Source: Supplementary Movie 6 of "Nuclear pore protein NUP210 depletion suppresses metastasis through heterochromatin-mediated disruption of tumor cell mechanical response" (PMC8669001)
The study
The authors deplete NUP210 in mouse and human breast cancer cells and test what this does to chromatin, gene expression, adhesion, the actin cytoskeleton, migration and spread of tumours in mice.

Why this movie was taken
It is the knockdown half of a pair; Supplementary Movie 5 shows control (sh-Ctrl) cells. The cells are 6DT1 mouse mammary tumour cells with shRNA knockdown of Nup210, on type I collagen. They express a two-part reporter: F-tractin (red) marks F-actin, and MLC2, myosin light chain 2 (cyan), reports myosin II. Cells were treated with 1 µM cytochalasin D, which blocks actin polymerization, for 1 h, then the drug was washed out and imaging went on for about 15 h. It is not stated whether time zero is exactly the washout. Single panel, Airyscan microscope, one image about every 15 min; the printed clock (h:min:s) runs from 0:00:00 to 14:42:57. Scale bar 5 µm.

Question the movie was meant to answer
In cells with reduced NUP210, where are F-actin and myosin II, relative to each other and within the cell, over the hours after cytochalasin D treatment?

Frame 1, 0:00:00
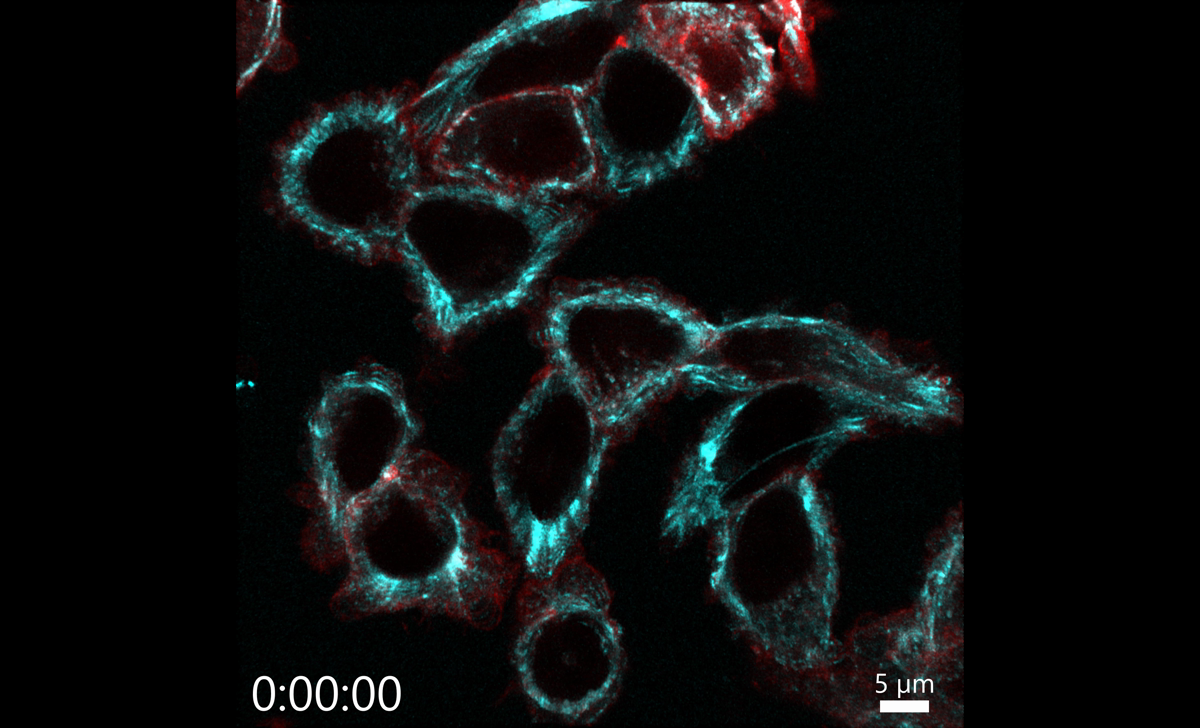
These mouse mammary tumour cells pull on collagen through an actomyosin network. Actin filaments polymerize to push the edge outward and also form the tracks on which bipolar myosin II filaments slide to generate tension, which normally passes to the matrix through adhesions and to the nucleus through cytoskeletal linkages. NUP210 sits in the nuclear pore, so any effect of its depletion on this network would probably be indirect, through gene expression or nucleus-cytoskeleton coupling. Cytochalasin D caps filament barbed ends, and washing it out tests how the knockdown cells rebuild and where myosin settles.

At the first time point the cells already hold substantial myosin II assemblies. MLC2 lies in short, aligned bundles in a cortical band around the large dark centres, presumably nuclei, and gathers at the tapered ends of several cells. F-tractin is mostly weaker and extends beyond MLC2 into a scalloped, bleb-like or ruffled margin, so the outermost actin is relatively myosin-poor. One cell group has much stronger F-tractin overlapping MLC2, perhaps from uneven reporter expression. Only a few compact actin foci, typical of cytochalasin in other cells, are visible. Disruption may have been partial or recovery already under way; without a pre-drug frame, neither can be settled.

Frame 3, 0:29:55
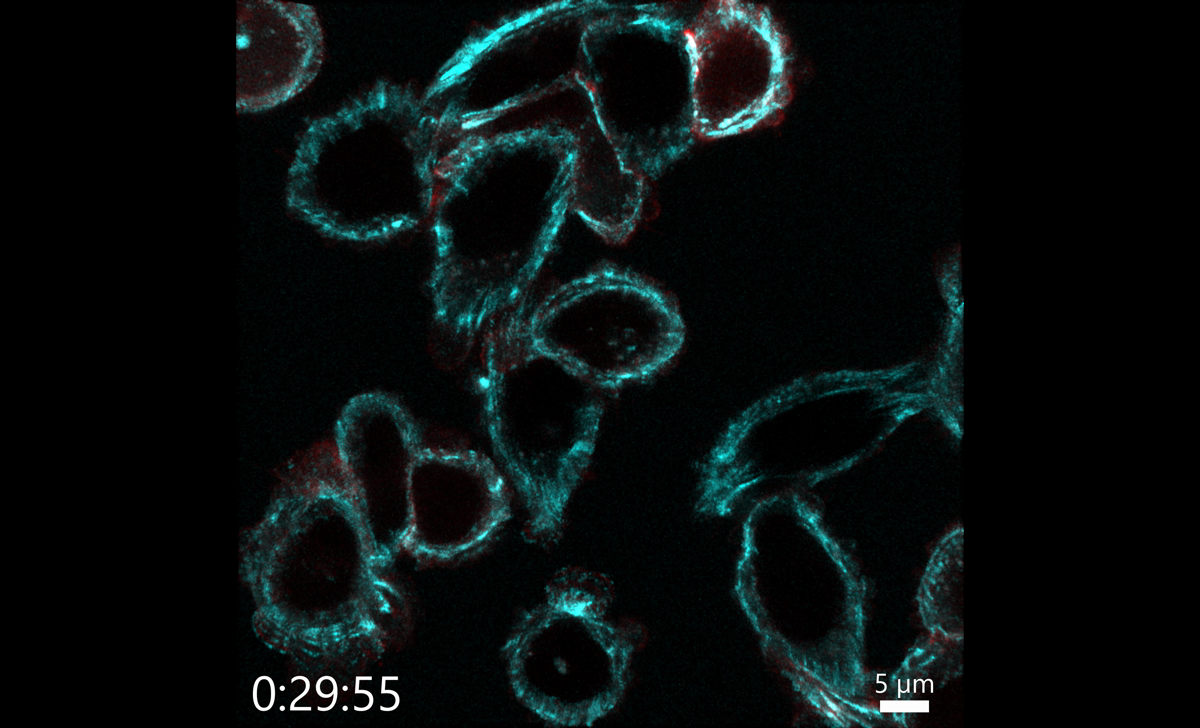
The knockdown cells are already motile and remodelling their contractile network within half an hour, so enough actin is turning over for force and shape change, whatever drug effect remains. The triangular central cell parts from its elongated neighbour and rounds into an oval within the first 15 min, keeping a continuous MLC2 cortex, which suggests cortical tension pulled it in as the contact or adhesions released.

Myosin is being redistributed within cells. In the cell below it, the dense MLC2 bundle at the tapered end loosens into fine, ladder-like stripes, probably bipolar filaments in register. The small round cell gathers MLC2 at the neck of a protrusion, leaving only sparse signal in the actin-edged cap, as if contractility were concentrated behind the edge. A cell wedged in the upper group begins to squeeze an MLC2-rimmed tip out between its neighbours.

F-tractin dims by about a third relative to a steady MLC2 signal, but the companion control cells dim at least as fast, so bleaching probably explains most of it and the thinner fringe is no evidence of lost F-actin. Blebs still edge several cells, although the brightly labelled cell becomes compact and smooth-edged. A third cell appears in the lower-left cluster, but its origin is unresolved.

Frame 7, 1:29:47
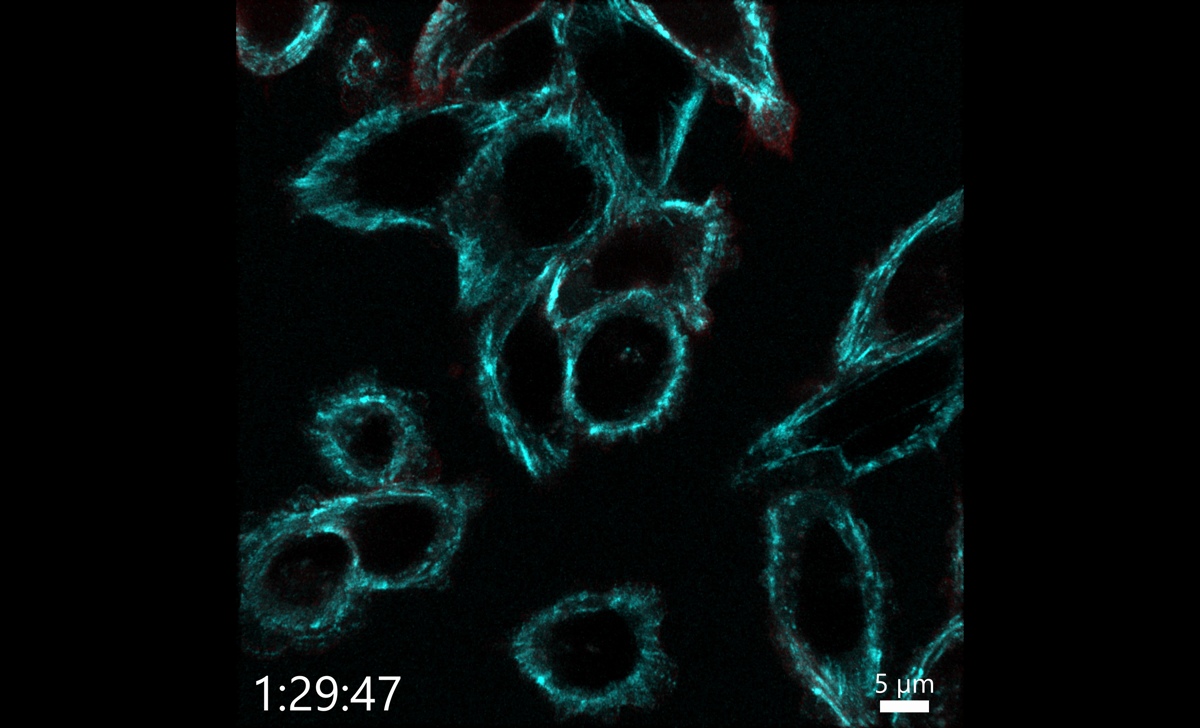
The knockdown cells now run the whole migration cycle, protruding, moving the cell body and rebuilding tension-bearing bundles, so their actin is clearly polymerizing again, at least by now. The wedged cell, whose emerging tip was rimmed with MLC2, gains an F-tractin-rich, MLC2-poor front within 15 min. Its body then slips out of the gap, and by 1:15 it has spread against the oval cell. Thick MLC2 bundles now line its concave edges, where arcs under tension typically form between adhesion sites. Actin probably leads while myosin II assembles behind and draws the body along.

The strongly labelled cell repeats this layout, elongating with an F-actin-rich tip ahead of its myosin cortex. The rounded cell at the left of the upper group becomes tapered, its MLC2 aligned toward the point, suggesting renewed anchorage. The small round cell, by contrast, withdrew its capped protrusion.

Small F-actin blebs still appear on several cells, so cortical blebbing continues alongside these advancing fronts.

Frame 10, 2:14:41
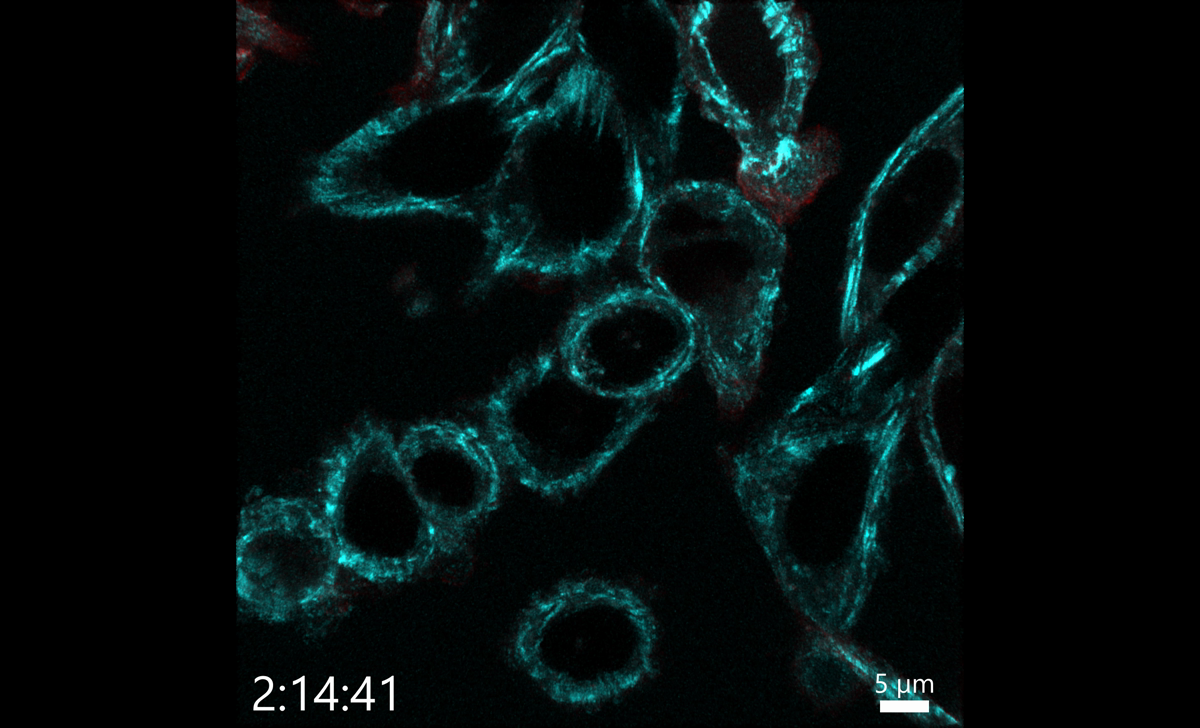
[clock 2:14:41] The knockdown cells keep building tension-bearing myosin arrays, but these are short-lived and seem to reposition whole cells. In the large upper cell, the diffuse MLC2 mesh coarsens by 1:59 into short parallel bundles at its upper and lower edges. Within another 15 min the lower edge has drawn inward and most bundles there have gone, while those at the upper edge persist, as if contraction had outlasted local anchorage.

The formerly wedged cell loses its myosin-lined left corner in that same step and swings into a teardrop with a tapered process pointing away from the group. Adhesion release would explain both, though adhesions are unlabelled.

The strongly labelled cell first gathers MLC2 at its tip, then by 2:14 swells out a broad F-actin-rimmed lobe beyond a myosin-dense neck. This repeats the actin-ahead-of-myosin layout, but cannot distinguish a pressure-driven bleb from a polymerizing front. Meanwhile the oval cell and the isolated lower cell round up with ring-like MLC2 cortices, so recovery is not a uniform march toward spreading.

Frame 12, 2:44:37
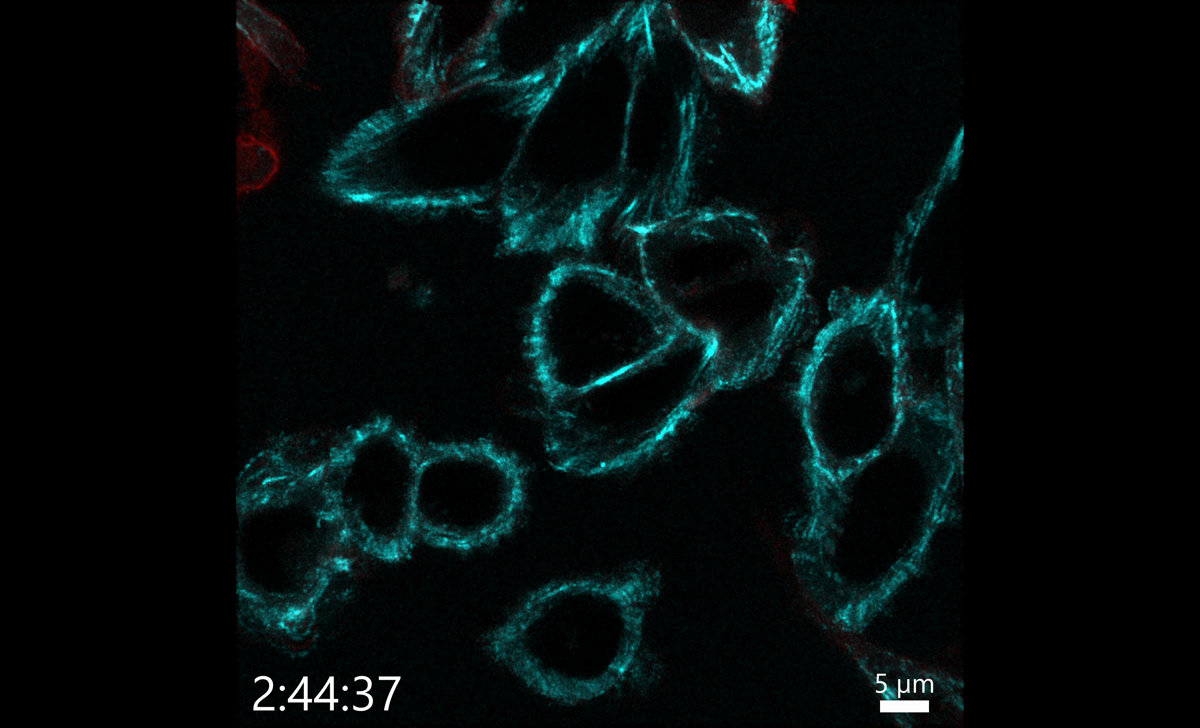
The knockdown cells are now concentrating myosin II at some of their contacts, which suggests that tension is borne there as well as along free edges. The oval cell keeps its ring-like cortex through 2:29, then by 2:44 becomes wedge-shaped, with a straight MLC2 line along its border with the lower neighbour and a bright node where they meet the former teardrop cell. Straightening suggests a taut interface, possibly coupled by cadherins, though a stress fibre beside the border would look similar.

The strongly labelled cell loses its F-actin-rimmed lobe by 2:29, leaving a pointed, MLC2-rich tip. That protrusion failed to carry the body forward, and myosin behind it may have helped withdraw it. The teardrop's process also shortens and broadens, and a thin strip of F-tractin and MLC2 haze splits its dark interior into two areas, already visible at 2:14.

In the large upper cell, MLC2 shifts from the upper to the lower edge, so the upper bundles were transient too. The isolated lower cell regains corners, while the elongated cell at the right appears to move down and become compact, trailing an MLC2-lined tail.

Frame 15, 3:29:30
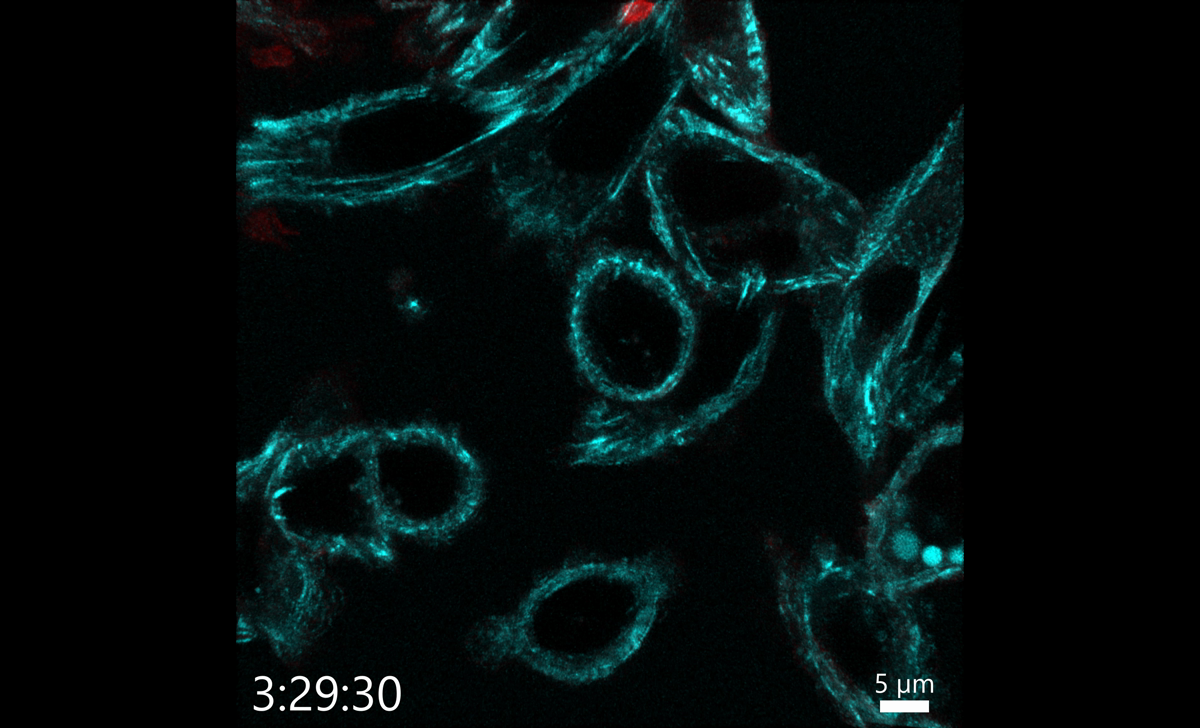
The knockdown cells are sorting into opposite tension states: some build long stress-fibre-like arrays while others release and pull into an even cortex. The oval cell's taut border has already slackened by 2:59, so that contact was short-lived, which weakens my suggestion of a stable cadherin-coupled interface. It then gathers ladder-like MLC2 stripes at one corner, loses the corner by 3:14 and becomes nearly circular with a uniform MLC2 ring. Lost anchorage probably lets cortical tension round it; mitotic entry is possible, but chromatin is unlabelled.

The former teardrop spreads instead. Thin ruffles at 2:59 give way by 3:14 to broad edges lined with MLC2 and a dense myosin band where it meets its right neighbour. Its two dark areas, still split by a thin strip of F-tractin and MLC2 haze, could be two nuclei, which cytochalasin can cause by blocking cytokinesis.

The tapered cell at the left of the upper group elongates steadily away from it, its MLC2 aligning in long parallel bundles, while the large upper cell beside it spreads a broad, fan-like foot with fine, weaker MLC2. Strongly F-tractin-labelled neighbours touch the tapered tip with thin spikes at 2:59. The lower-left pair keeps its shared myosin-lined border, so contacts are not uniformly unstable.

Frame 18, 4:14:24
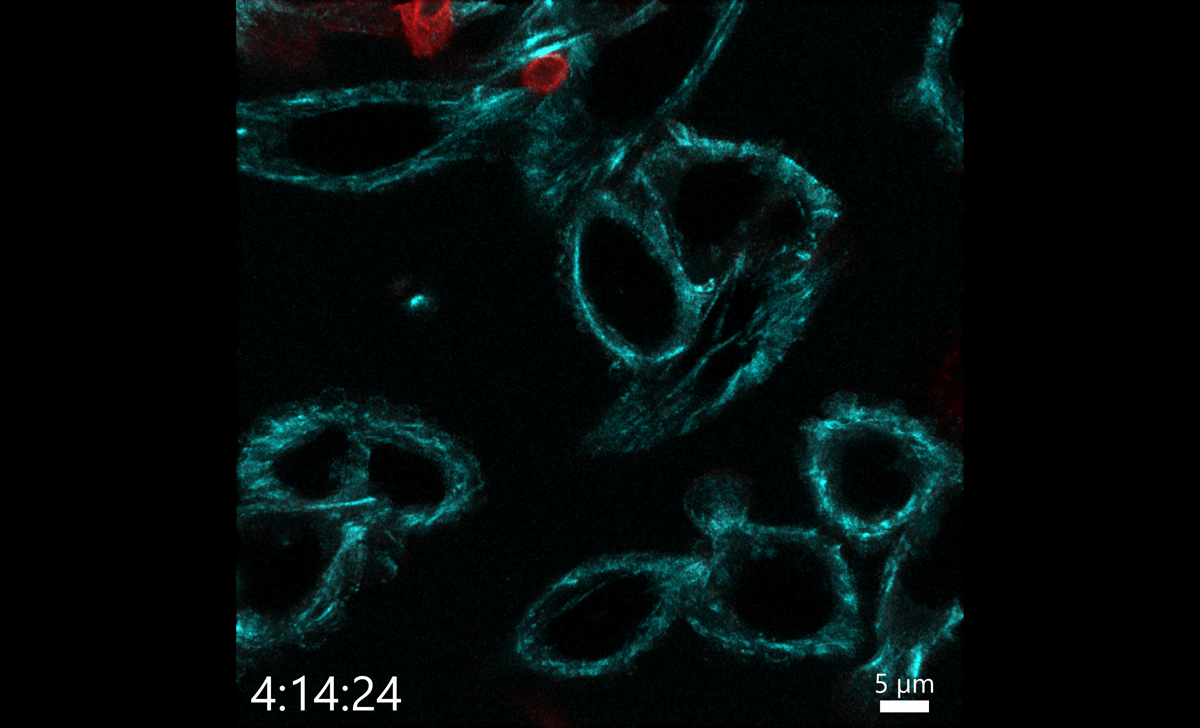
The knockdown cells seem to build tension in stretched bodies and lose it abruptly when an attachment gives way. The cell at the right stretches between two neighbours at 3:44, with MLC2 in long bundles along both flanks. By 3:59 it has parted from the former teardrop cell and become a compact ring, its thick MLC2 cortex edged with small blebs on the released side. Sudden recoil probably raises cortical tension and pressure there. The partner keeps a pointed, myosin-rich corner until 3:59, then withdraws it.

The crescent cell below the oval cell instead fills with parallel oblique MLC2 bundles by 4:14, suggesting firmer anchorage, though a shift in focus toward its base could contribute.

The oval cell re-elongates without dividing, making my mitotic suggestion unlikely. The isolated lower cell meets a neighbour, where MLC2 gathers; that neighbour carries a rounded bulge with myosin densest at its base. In cells imaged from the start, F-tractin has lost nearly three quarters of its strength relative to MLC2, as it does in the control, whereas newly visible patches at the upper edge are bright. Bleaching therefore hides actin in the older cells and makes newcomers look strongly labelled.

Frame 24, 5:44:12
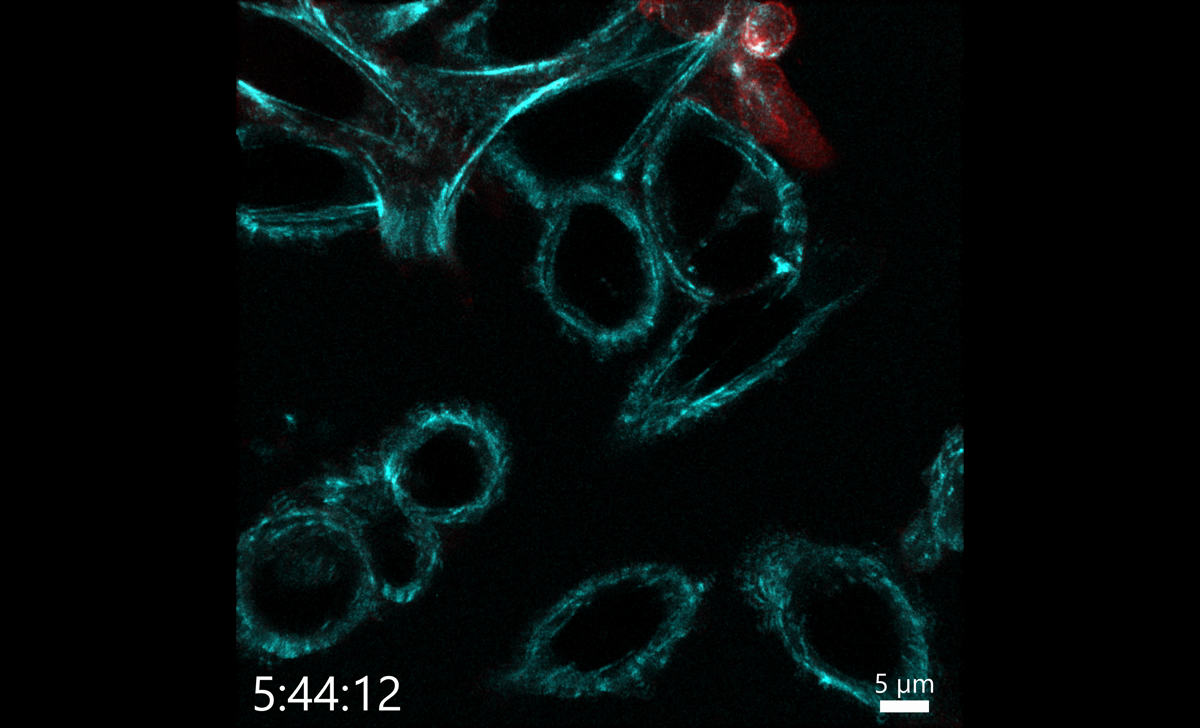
The knockdown cells are again extending actin ahead of myosin II, then building a tension-bearing foot behind it. At the upper left, a spreading cell pushes out F-tractin-rich, MLC2-poor blebs from 4:44 to 5:14. By 5:29 a broad base fills with fine MLC2 stripes, and by 5:44 thick MLC2 bundles line its concave flanks, suggesting that firm anchorage lets tension align filaments into arcs. A strongly F-tractin-labelled cell also sends an MLC2-poor lobe along its rounded neighbour.

Other cells convert or lose protrusions. The bulge beside the lower contact gives way to a dense MLC2 bar at 4:29, consistent with myosin drawing it in. The cell reaches the crescent cell by 4:44, then pulls back, and its contact with the lower cell opens by 5:29.

The former teardrop rounds without furrowing, with two dark areas still inside one cortex, which favours two nuclei. In the lower-left cluster, however, two such areas resolve into separate myosin-ringed cells, either abutting neighbours or division products. The crescent's oblique bundles come and go, so focus probably contributed there.

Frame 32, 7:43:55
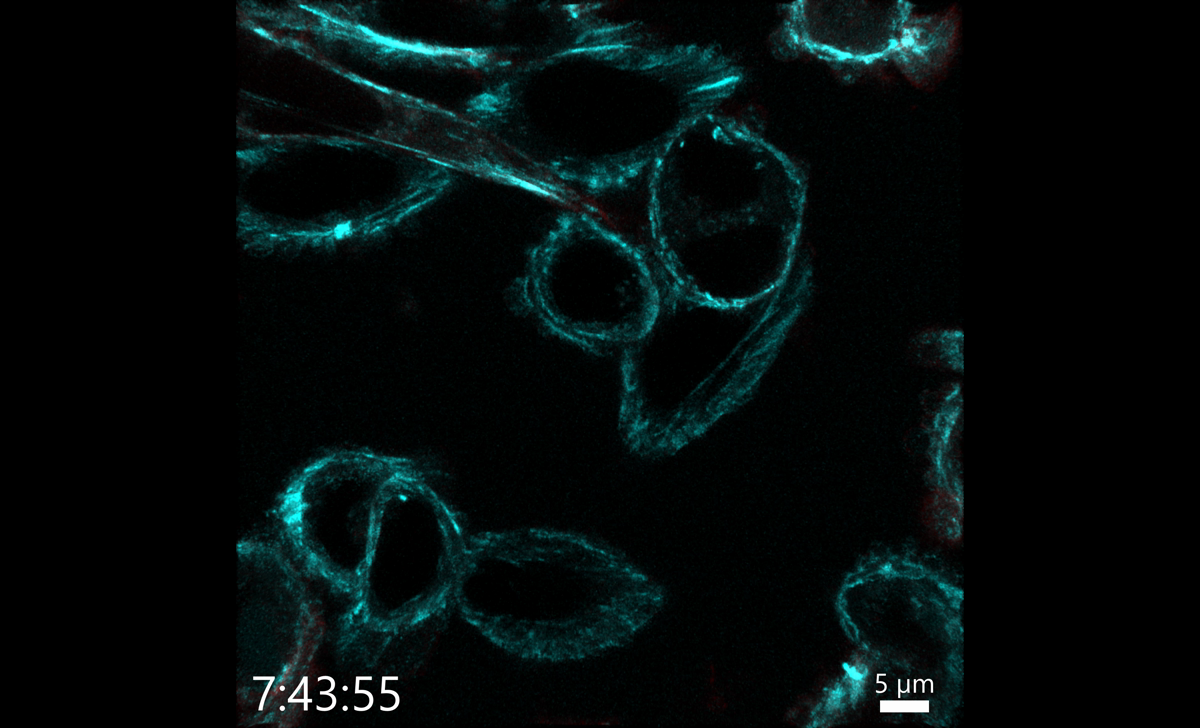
The knockdown cells again lead with F-actin and follow with myosin II, this time turning a front into a long contractile process. The upper-left foot persists at 5:59 but is gone by 6:14, so its anchorage was less firm than I suggested. An F-tractin-rich, MLC2-poor front, from the same cell or a neighbour, then threads between the upper cells, reaches the small oval cell by 6:59, and at 7:13 an F-tractin patch, probably its tip, fills the gap beyond. By 7:28 the tip has drawn back to the near side. MLC2 bundles line the process behind its F-actin tip, and by 7:43 it has narrowed, probably under tension.

A strongly labelled cell at the upper right trades its MLC2-poor lobe for a round shape with a thick cortex of F-tractin and MLC2 by 6:29.

In the lower-left cluster, a dense MLC2 plate forms where the large cell meets the pair by 6:59, but the cells have separated there by 7:28. The pair then flattens into a straight border, with much of its MLC2 on outer edges, so contact alone does not fix myosin there. The isolated lower cell makes and loses an MLC2-poor bleb, then touches the pair.

The former teardrop keeps two dark areas without furrowing, further favouring two nuclei.

